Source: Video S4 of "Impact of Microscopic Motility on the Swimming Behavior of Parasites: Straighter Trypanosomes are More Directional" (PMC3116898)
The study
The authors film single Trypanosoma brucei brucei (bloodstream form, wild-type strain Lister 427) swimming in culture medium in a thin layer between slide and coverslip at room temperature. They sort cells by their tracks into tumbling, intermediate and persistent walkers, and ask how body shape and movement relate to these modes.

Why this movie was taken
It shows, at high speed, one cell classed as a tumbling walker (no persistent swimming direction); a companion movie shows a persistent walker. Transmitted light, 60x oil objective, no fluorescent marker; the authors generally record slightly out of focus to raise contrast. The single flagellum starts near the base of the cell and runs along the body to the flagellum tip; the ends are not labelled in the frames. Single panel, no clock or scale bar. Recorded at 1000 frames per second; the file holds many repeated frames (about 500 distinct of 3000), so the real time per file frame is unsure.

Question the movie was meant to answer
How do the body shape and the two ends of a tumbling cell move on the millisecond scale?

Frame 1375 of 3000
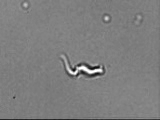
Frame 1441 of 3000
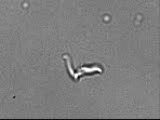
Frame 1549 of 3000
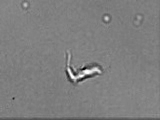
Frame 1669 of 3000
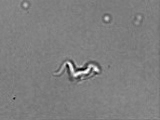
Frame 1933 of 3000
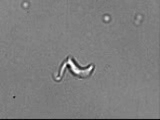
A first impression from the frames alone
The cell begins to advance only after bends begin to pass into the body, perhaps in steps tied to each handover. Seen: while one fold persists, up to about 1375, the cell turns but its centre barely moves. After the first handovers, the junction and the posterior end both move flagellum-first, ending about a third of a cell length ahead. Between handovers each junction bend stays nearly fixed against the background, and the next bend takes over farther forward. Comparing bends of the same sense (crest near 1882-2139 with crest near 2823-2995) still shows a forward shift, so this is not only a different bend being counted. Established: at low Reynolds number, progress requires a non-reciprocal sequence of shapes, such as a bend travelling along the body. Inference: bend transmission through the body, not the distal beat, may limit speed in this cell.

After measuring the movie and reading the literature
Trypanosome advances once bends enter its body
In one filmed trypanosome the tip kept beating throughout, but the cell moved forward mainly after bends began passing a stubborn kink into the body, which fits what is already known of trypanosome swimming.

The tests that would prove this finding could not be run: advance against transmitted bends across many cells, a midline trace, and free flow tracers. The one comparison available, a second high-speed cell, did not repeat it. What follows concerns one cell.

A trypanosome is driven by a flagellum that beats from its free front tip along the body it is attached to. The question was whether this tumbling cell moved forward only when bends crossed from the flagellum into the body.

The main observation holds in 1 of 1 tumbling cells. Up to about frame 1375 the free flagellum keeps beating, but one kink at the front of the body stays while the body turns and unfolds. The centre moves 3-4 px. Over the next 1600 frames alternating bends pass into the body and the centre moves 18 px, about a third of the cell's length. Beads do not move, keyframe-spaced samples agree, and bends of the same sense sit 7-13 px farther forward each time. This is translation, not stage drift or relabelled bends.

The stepwise part is weaker. Motion is larger after than before a handover in 3 of 4 events on one measure and 4 of 4 on another; the mean excess, about 2 px, beats 96-98% of shifted placements. But handovers were placed by eye. If the first is dated by the tip changing side, near 1130, almost no advance follows it. Some forward motion near 600-800 precedes any handover. Steps range from about 9 to about 3 px, bends are not strictly fixed between handovers, and compression ghosts lie close to two of them. The nearly regular tip flips leave room for rotation in the timing.

The likeliest explanation is ordinary wave propulsion, blocked at first and then transmitted; cause is inferred. The source paper does not examine this; its high-speed figures show end-to-end distance and end motion only. The principle is in print: a T. vivax cell halted at unchanged beat frequency because waves did not reach the posterior end (PMC4752354). T. brucei advances in discrete translocations with each stroke, and its tumbling is attributed to opposing waves (PMC3499580); I saw no clear opposing train, but by eye only.

In the persistent-walker movie bends are present in the body, yet the cell ends about 10 px toward its posterior side. Bends in the body are therefore not sufficient for advance.

What is left as new is one instance: a persistent fold in a T. brucei tumbler, with advance resuming as bends pass it.

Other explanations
(1) Counter-propagating tip-to-base and base-to-tip waves cancel before about 1375, the published cause of tumbling (PMC3499580). For: the cell is a tumbler and turns. Against: in frames 6-986 bends seem to form distally and stop at the kink, with no clear base-to-tip train; by eye only, wave direction was not measured. About 0.2; may coexist.
(2) Handovers are half-turns of a rotating three-dimensional shape and uneven speed is helical wobble. For: tip flips near 1130, 1640, 2150, 2710 are almost even; focus along the body changes; PMC4752354 warns that rotation makes single-point speeds fluctuate. Against: does not explain the slow first half; if 6 file frames are 1 ms (uncertain) the cycle is about 5-6 Hz, above the published 2.8 Hz rotation. About 0.1 for the slow-fast switch; about 0.4 as a contributor to step timing.
(3) Drift, flow or a different bend being counted. Against: beads static, same-sense bends and whole centroid shift. Flow itself untested. About 0.05.
(4) Transient adhesion to glass released near 1400. Not tested; the posterior end moves and the body turns before release. About 0.05.

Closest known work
NEAREST: PMC4752354 (opened at passages). A T. vivax cell in wet blood halted for three beats at unchanged frequency because the wave was not propagated along the body to the posterior end, 'rendering these tip-to-base beats ineffective', then moved on. Same principle. LEFT AS NEW: only the instance, a persistent fold at the front of the body of a T. brucei tumbler in medium, with advance resuming as bends pass it.
PMC3499580 (opened at passages): T. brucei; each up- or down-stroke gives a translocation of about 0.7 um; about 8 beats per rotation; tumbling from counter-propagating waves. Same: stepwise advance as waves run posteriorly. Differs: per stroke, in directional swimmers.
PMC12136433, PMC4288712 (simulations) and PMC4180810 (forces): seen only in search listings, not opened.

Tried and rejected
Automatic midline tracing between tracked ends: one run returned nothing, one errored, two jumped onto the halo fringe or lost the flagellum; no curvature, beat counts or wave directions are reported from them. Tip-beat frequency not quantified: the farthest-pixel tip jumps between ends. Frame-difference peaks are mostly codec refreshes about every 120 file frames, not motion. Real time per file frame stays unsure, so no speeds are given.

